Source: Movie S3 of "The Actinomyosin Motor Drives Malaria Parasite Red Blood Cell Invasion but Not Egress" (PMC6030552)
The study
The authors conditionally delete GAP45, a core component of the parasite's actinomyosin motor complex (glideosome), in asexual blood stages of Plasmodium falciparum cultured in human red blood cells, and test what the motor does in exit from the old red cell and entry into new ones. The gene is removed by rapamycin-induced DiCre recombinase in the GAP45:loxP line.

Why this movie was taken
It films live merozoites (the small released parasites) without GAP45 (ΔGAP45, rapamycin-treated) among red blood cells. Movie S2 is the mock-treated (DMSO) counterpart. Single greyscale panel with no fluorescent marker visible; the paper's stated live-imaging method is differential interference contrast (DIC) light microscopy. The printed clock runs from 0:00:30.907 to 0:07:11.074 (h:min:s), about 3 s per frame on average if frames are evenly spaced. What clock zero marks is not stated. Scale bar 5 µm.

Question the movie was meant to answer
How do released merozoites lacking GAP45 interact with the red blood cells they contact, and what, if anything, happens to the shape of those cells?

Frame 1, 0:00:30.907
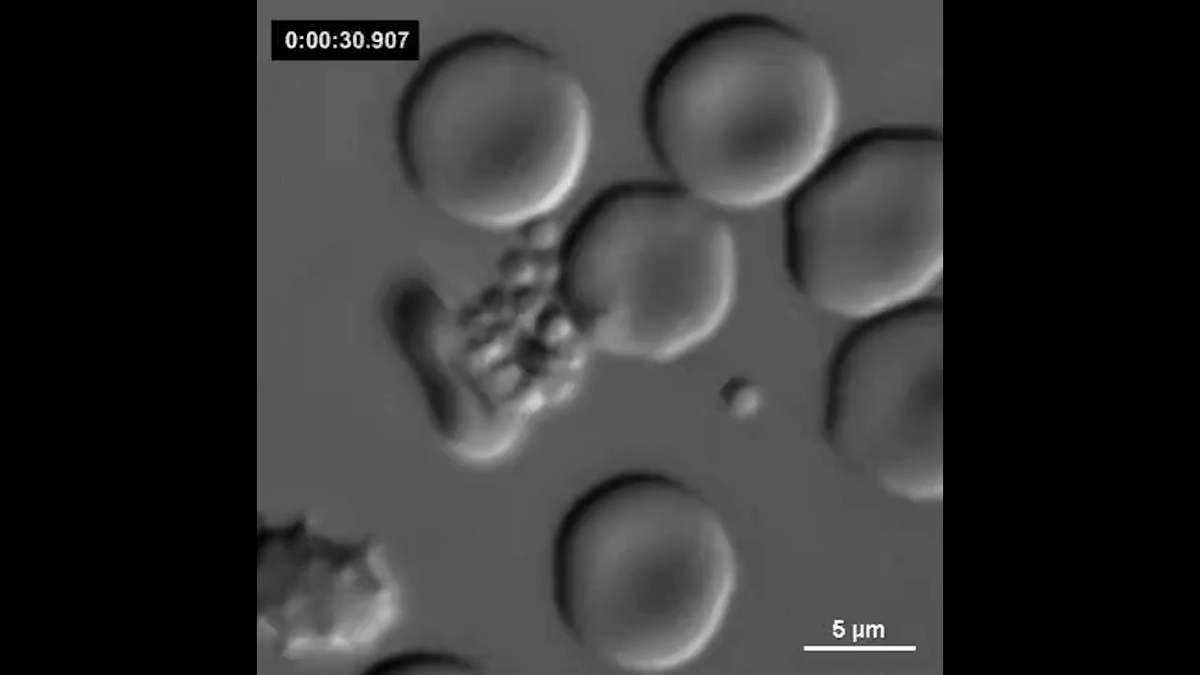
A mature *P. falciparum* schizont has opened and its ΔGAP45 merozoites, each little more than a micrometre across, lie exposed in a tight cluster among uninfected red cells. The dark spot within the cluster is probably the residual body with its haemozoin. One similar-sized body, probably a stray merozoite, lies a few micrometres off, so at least partial dispersal appears possible without GAP45.

Normally, a merozoite attaches through surface and apical adhesins, often making the red cell membrane buckle and wrap around it. It then reorients its apex, secretes rhoptry contents and forms an AMA1–RON tight junction. GAP45 anchors myosin A's complex to the inner membrane complex beneath the plasma membrane, letting the motor pull on actin filaments coupled to adhesins and drive the parasite inward. Entry is often followed by host-cell echinocytosis, a spiky shrinkage. Deleting GAP45 therefore tests which steps need motor force and which need only adhesion and secretion.

At this moment several merozoites abut the nearest red cell and blur part of its margin. That cell already has a faceted outline with a blunt corner on its lower side, as do the two cells farther off, so facets alone are not a response to contact. The elongated cell flanking the cluster may be tilted or folded. A distant cell is already crenated, from an unknown earlier cause, so spikiness alone cannot be credited to these parasites.

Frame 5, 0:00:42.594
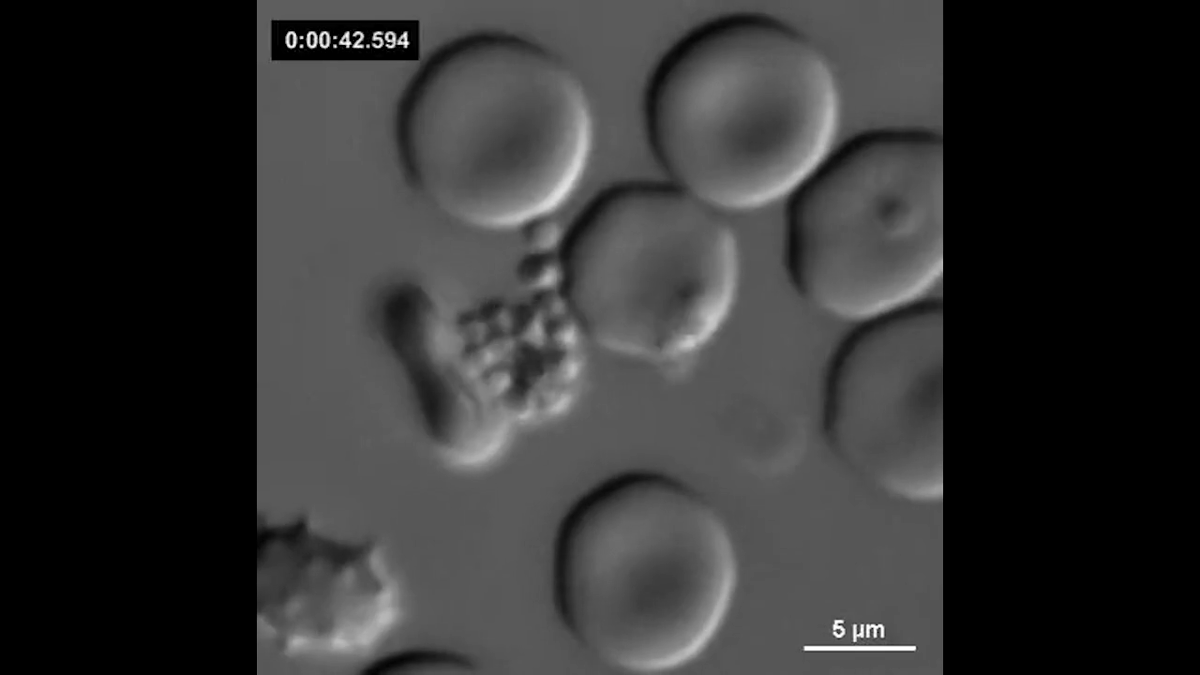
A disturbance crosses the red cell beside the cluster, most likely one or more ΔGAP45 merozoites passing over or under it. It starts at the cluster-facing margin, shows faintly in the cell's face, then strongly, and within about 12 s reaches the opposite lower edge, where the outline becomes lumpy with a small projection. Travel at micrometres per frame fits moving parasites better than a dent made by a fixed one, although brief membrane buckling cannot be excluded. Deep deformation would be unexpected here: in other work, parasites wholly lacking myosin A attached but did not deform their hosts (PMC7644091).

A second red cell, farther off, gains a discrete, roughly micrometre-wide spot on its face. It has the same relief as the free merozoites, so it is probably a parasite lying against that cell and not a dimple. The stray merozoite drifts and blurs out of the focal plane, consistent with passive motion in the medium. No merozoite visibly enters a cell, and no new crenation has developed.

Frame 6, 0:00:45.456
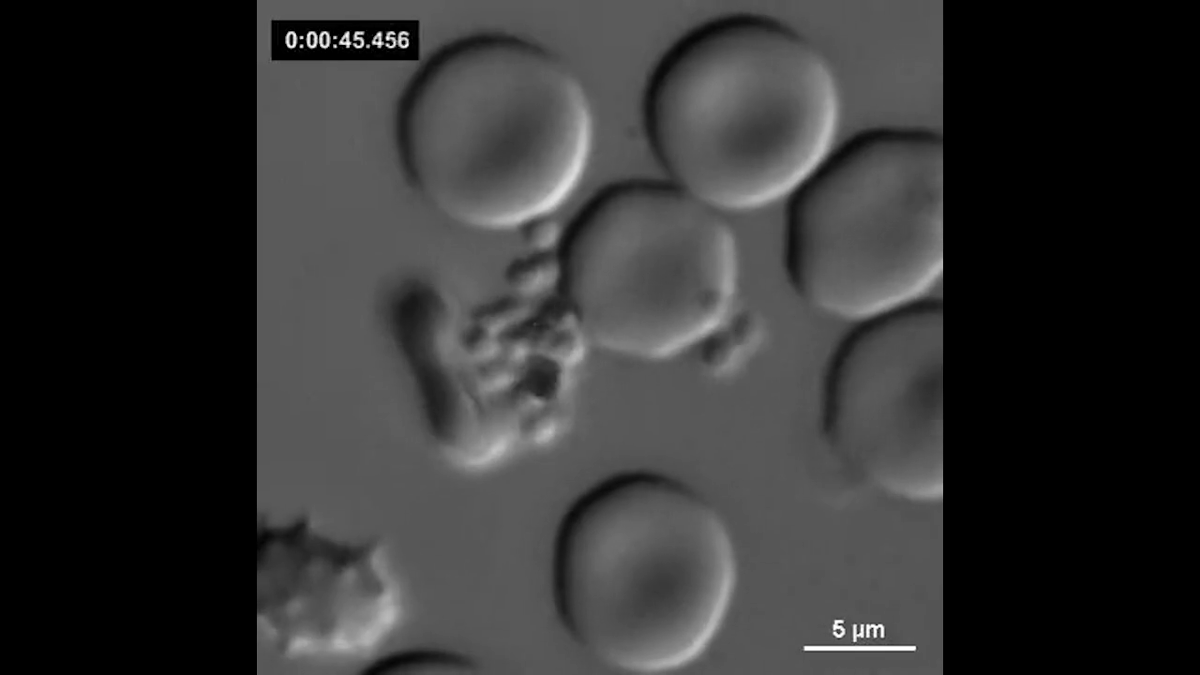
The ΔGAP45 merozoites are dispersing further, and the first contact beside the cluster ends without entry. Two or so small bodies, probably merozoites, now sit just outside the far edge of the neighbouring red cell, where its margin was lumpy about 3 s ago. That margin is smooth again, apart from a small spot near the edge that may be an attached parasite or a residual dimple. Parasites passing over or under the cell therefore explain much of the earlier moving "deformation", and any real bending was elastic and brief, as the spectrin-supported membrane would allow.

The second red cell has lost its discrete central spot, so that was a passing or weakly held contact rather than stable settlement. The cluster is loosening too, separating around the dark residual body. Spread this quick probably reflects release and fluid drift, which need no gliding motor. No new crenation has appeared.

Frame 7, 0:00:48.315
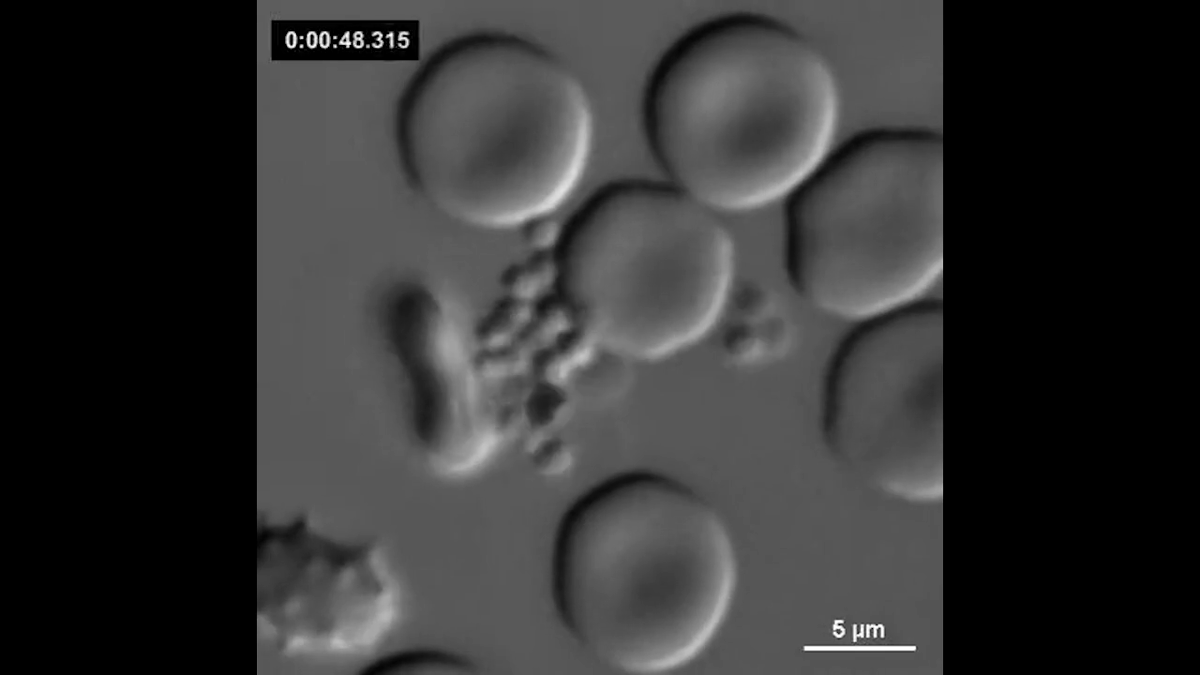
The ΔGAP45 merozoites keep separating, and contact with the neighbouring red cell again ends without entry. The small spot near that cell's far edge is gone and its margin there is rounder, so the spot was a short-lived contact or dimple, not a stable attachment. The bodies beyond that edge, now looking like about three merozoites, have moved roughly 1.5 µm farther off and blurred. Merozoite gliding reported elsewhere is of similar speed, but moving off together while leaving focus fits drift better.

In the main cluster, individual parasites are now easier to distinguish, leaving the dark residual body more exposed. Several still abut the same red cell, and one lies between it and the next cell, yet neither membrane visibly wraps them. Adhesion may be holding them, but crowding would look the same. A faint disc, 2–3 µm across, beside the residual body could be an out-of-focus merozoite or a membrane remnant of the old host cell. No new crenation has developed.

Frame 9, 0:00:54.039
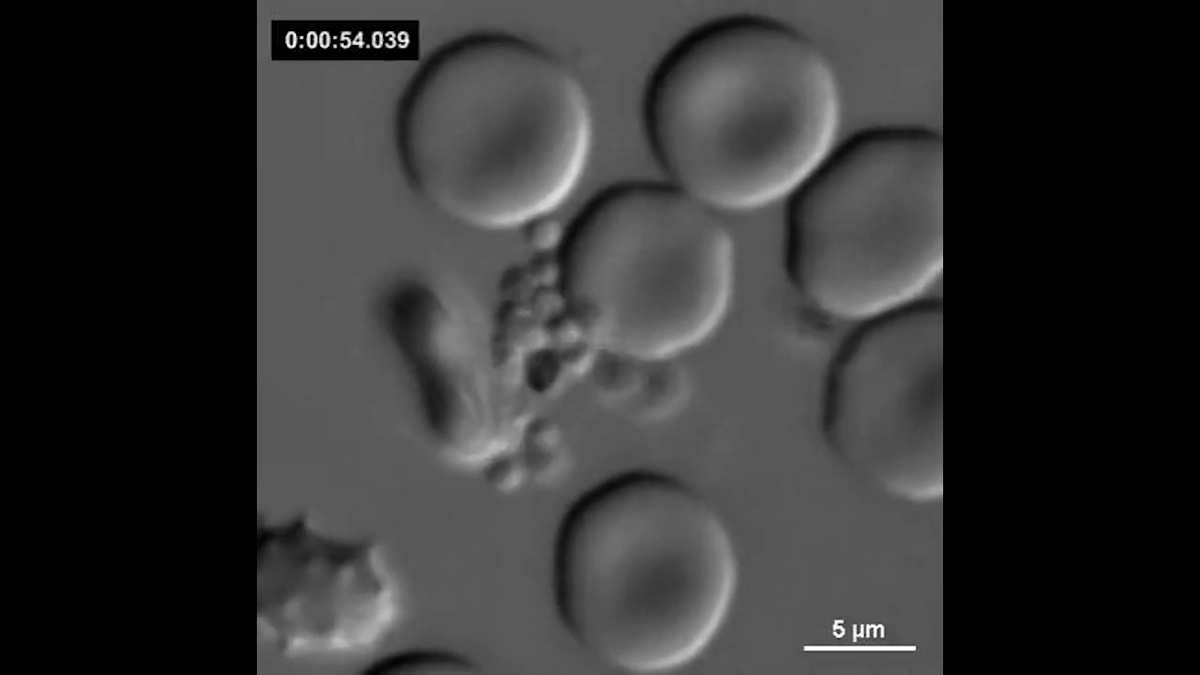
The elongated red cell flanking the cluster is now changing shape: its cluster-facing side loses its smooth, full relief, and fine creases converge on its lower end, where about three merozoites have gathered. The creases sharpen over roughly 6 s. ΔGAP45 parasites may be adhering there and pulling or folding the membrane, using surface ligands rather than motor force. The cell tilting or flexing in the flow could look similar, so persistence matters.

One merozoite wedged between the two nearest round cells barely moves while the rest of the cluster rearranges and the residual body shifts over a micrometre. It is probably attached, or simply trapped. Those cells show no clear wrapping, although parasites obscure part of one margin.

The faint disc noted earlier now separates into two blurred bodies, favouring out-of-focus merozoites over a membrane remnant. The detached group drifts a further 2–3 µm and fades from focus, as passive transport would predict. No entry or new crenation is visible.

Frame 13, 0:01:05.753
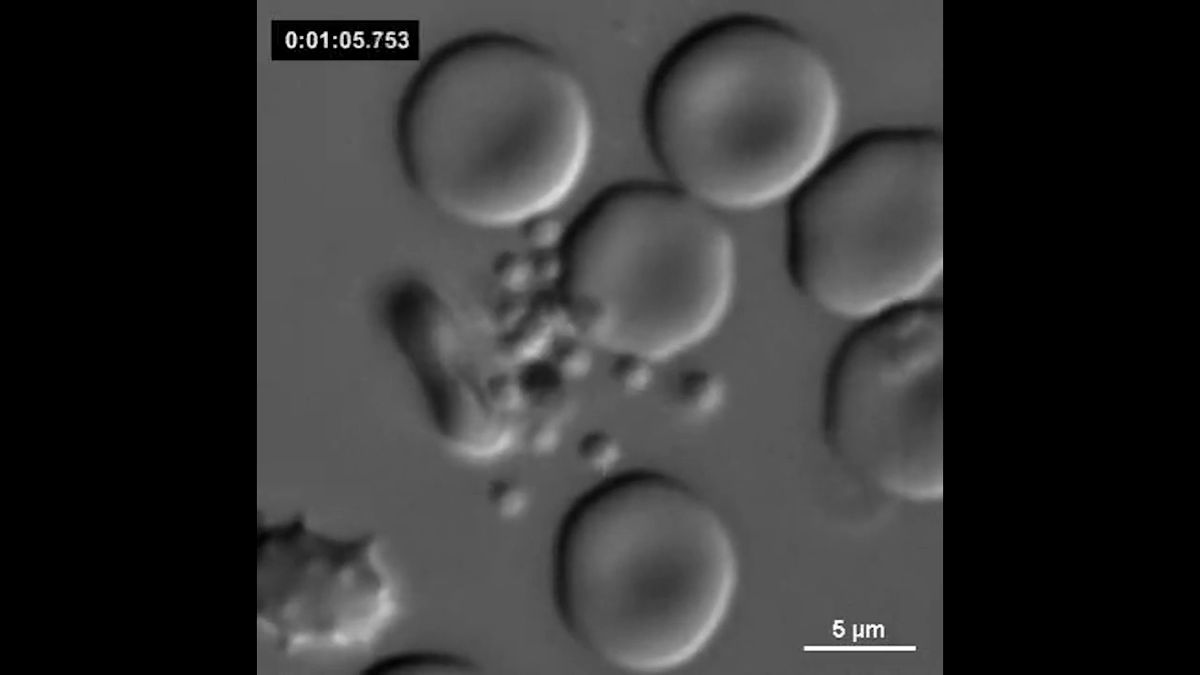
The ΔGAP45 merozoites are now coming apart into separate parasites, and some linger at red cells, but none enters. Individuals leave the cluster in different directions by a micrometre or two, then barely move, which fits loss of cohesion and drift. One hovers within about a micrometre of the lower round cell without denting it.

Two parasites hold better: the one wedged between the round cells, and another that has overlapped the nearest cell's cluster-facing lower margin since about 0:51. Staying at one place for some 15 s while its neighbours rearrange suggests that this second parasite is attached. The margin beside it runs straight to a blunt corner, but both the facet and the corner were there when the recording began, so they are not evidence that the parasite is pulling the membrane.

Farther off, blurred bodies reach the junction between two red cells, then overlie the lower one, whose face looks distorted as the disturbance shifts across it. Out-of-focus overlap explains this most simply.

The elongated cell's lower end has rounded as its merozoites left, although some creasing remains, weakening the idea that they were folding it. No new crenation appears.

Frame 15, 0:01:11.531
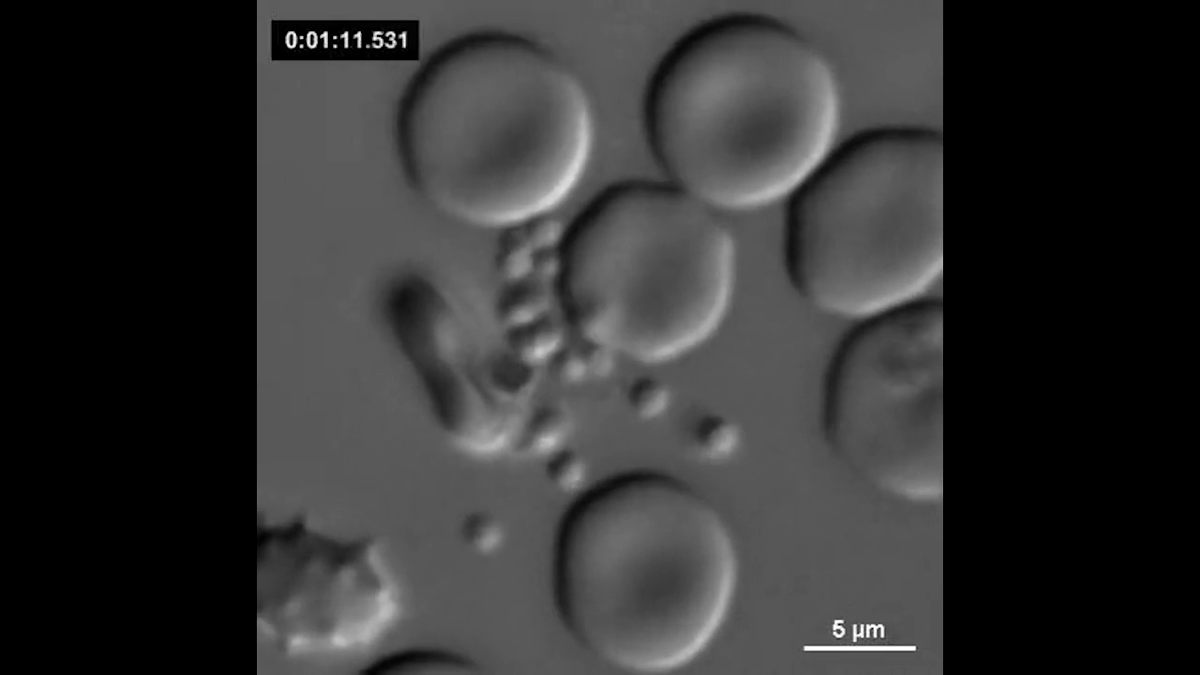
An attached ΔGAP45 merozoite keeps its place on the nearest red cell without visibly bending it. The relief at the cluster-facing lower edge sharpens, but it has the same shading as the free merozoites, so it is the parasite's own body coming into better view and not a depression pulled into the membrane. The cell's blunt lower corner and straight facets persist. Two more merozoites now lie against this edge, and none enters.

The remaining cluster has become a column along the same cell, held by adhesion or simply confined. The freed merozoites move unevenly in different directions, roughly 0.5–2 µm per 3 s. For bodies this small, Brownian motion and slight flow suffice, without gliding. The one hovering over the lower round cell slips sideways, so it was not firmly attached.

The residual body shifts against the elongated cell, whose creases persist. Blurred bodies still overlie the more distant cell. No new crenation appears.

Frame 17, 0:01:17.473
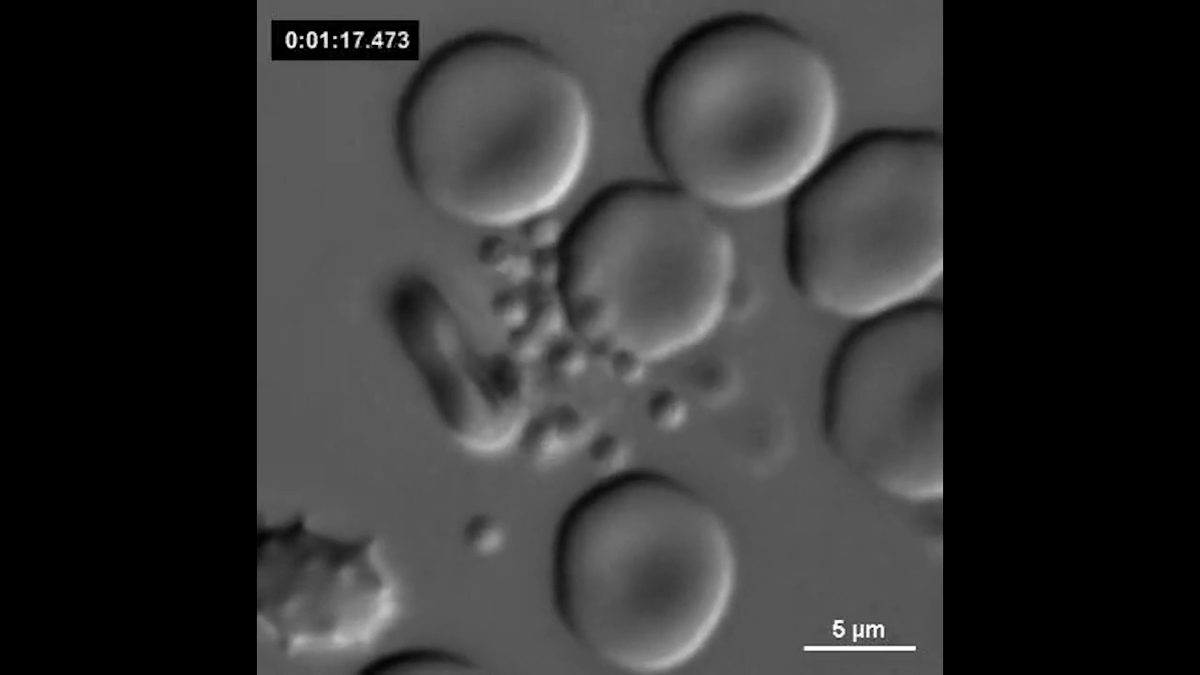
The merozoite cluster is loosening, and the nearest red cell keeps ΔGAP45 parasites at its lower margin without admitting any. The parasite overlapping that margin stays at the same site, now for about 25 s. A second merozoite reaches the lower edge within about 3 s and is still there 3 s later. Persistent contact favours adhesion, but the host outline keeps its original facets, with no pocket and no wrap. In other work, parasites lacking the whole myosin A motor likewise stayed attached without deforming the red cell (PMC7644091).

Elsewhere contacts are weak. One merozoite skims the lower round cell's edge and moves on without denting it, while others drift out of focus. The lone merozoite near the crenated cell hardly moves, far less than Brownian motion should allow, so it is probably stuck to the coverslip.

The more distant cell's face is smooth again within 3 s of the blurred bodies leaving, so its earlier distortion was probably mostly overlap. No new crenation appears.

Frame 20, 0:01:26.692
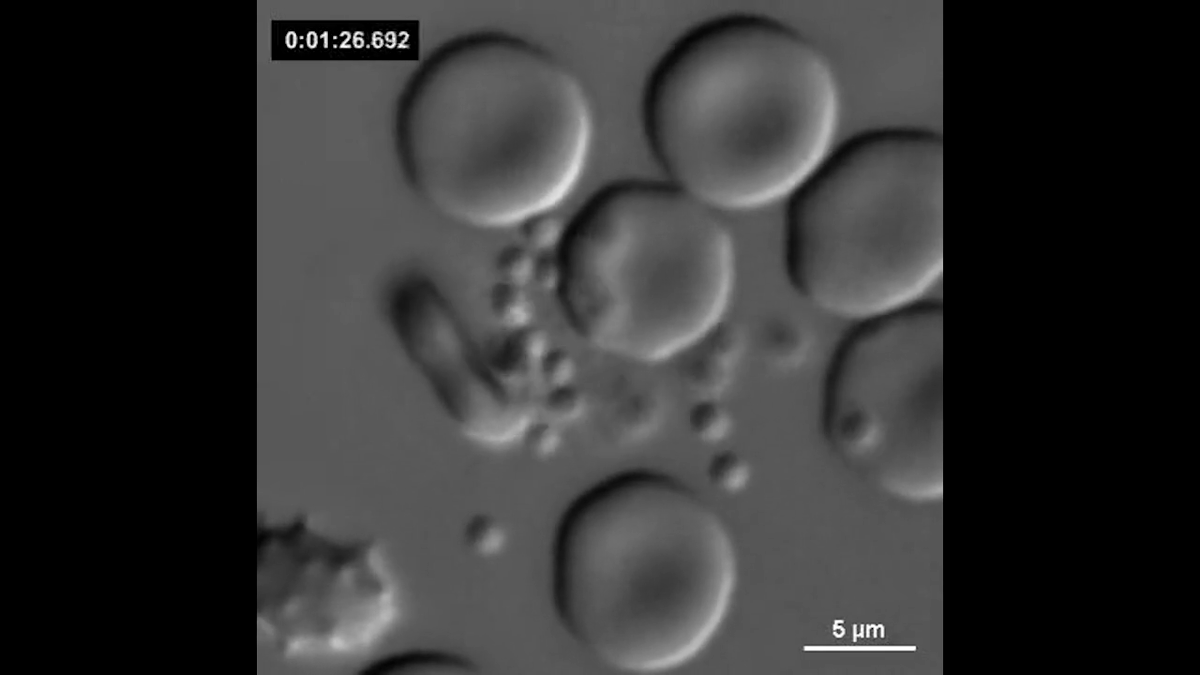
A broad scalloped relief now appears along the cluster-facing side of the nearest red cell, and it may be several ΔGAP45 merozoites sliding over or under the cell. Until about 3 s ago the only relief was the parasite that has persistently overlapped the lower margin. The band appears just as the column beside this edge thins, while the opposite side and the outer outline keep their shape, so moving parasites are at least as likely as a true fold. Real buckling by parasites without GAP45 would have to come from ligand–receptor binding, so persistence is the test. The second merozoite has left the lower edge, which stays flattened as it was at the start, so its contact was not needed to hold that shape.

At the more distant red cell, a merozoite reaches the margin, stays for about 3 s, then appears about 1 µm inside the outline. It most likely slid over or under the cell, since no sealed pocket or entry constriction shows. Other merozoites keep dispersing, and no new crenation appears.

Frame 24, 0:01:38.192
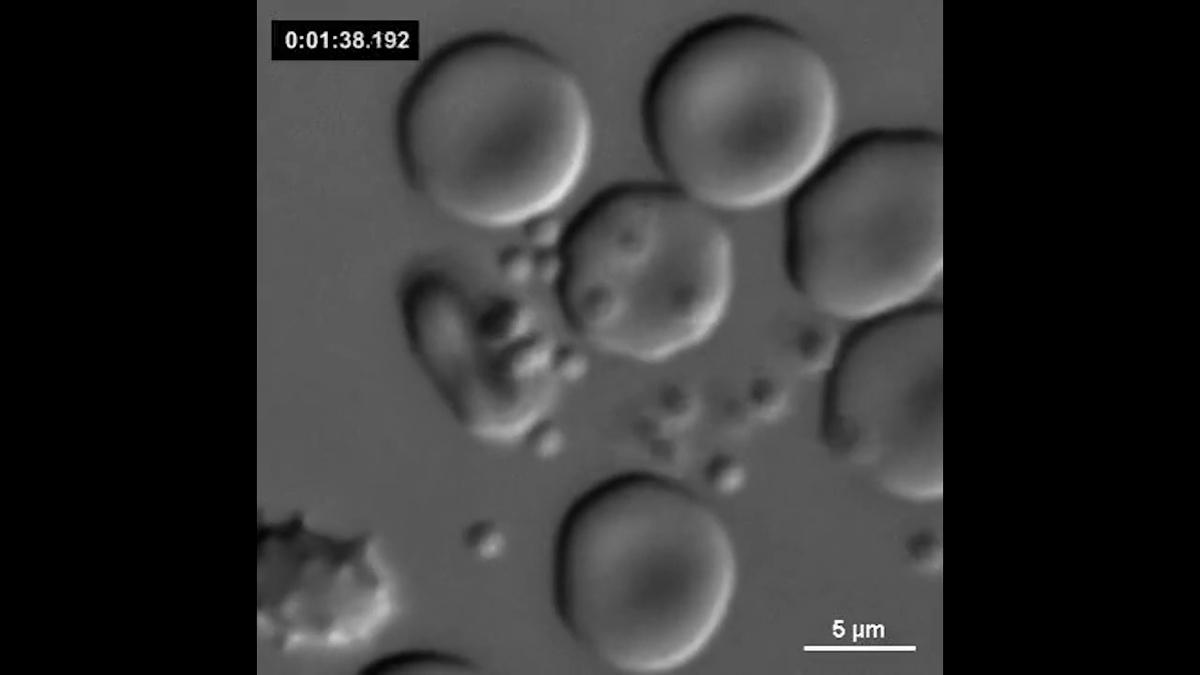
Merozoites keep moving across the nearest red cell while one ΔGAP45 parasite holds its place, and the host itself shows no progress toward being entered. The broad relief mostly fades within 3 s, then resolves into two roughly micrometre-wide spots on the cluster-facing half and a fainter one opposite. The spots have the relief of free merozoites, so they are probably parasites above or below the cell and not dimples, and most of the broad relief was probably the same parasites in transit. The lower spot lies where a parasite has been since about 0:51, making attachment likelier there. The wedged merozoites stay put.

At the more distant red cell, the merozoite inside the outline most likely exits past the lower edge within 6 s and drifts away, supporting passage over or under rather than entry. Another spot then appears just inside that margin.

The elongated cell looks broader, probably by tilting, as the residual body and merozoites come to overlap it. No entry or new crenation is visible.

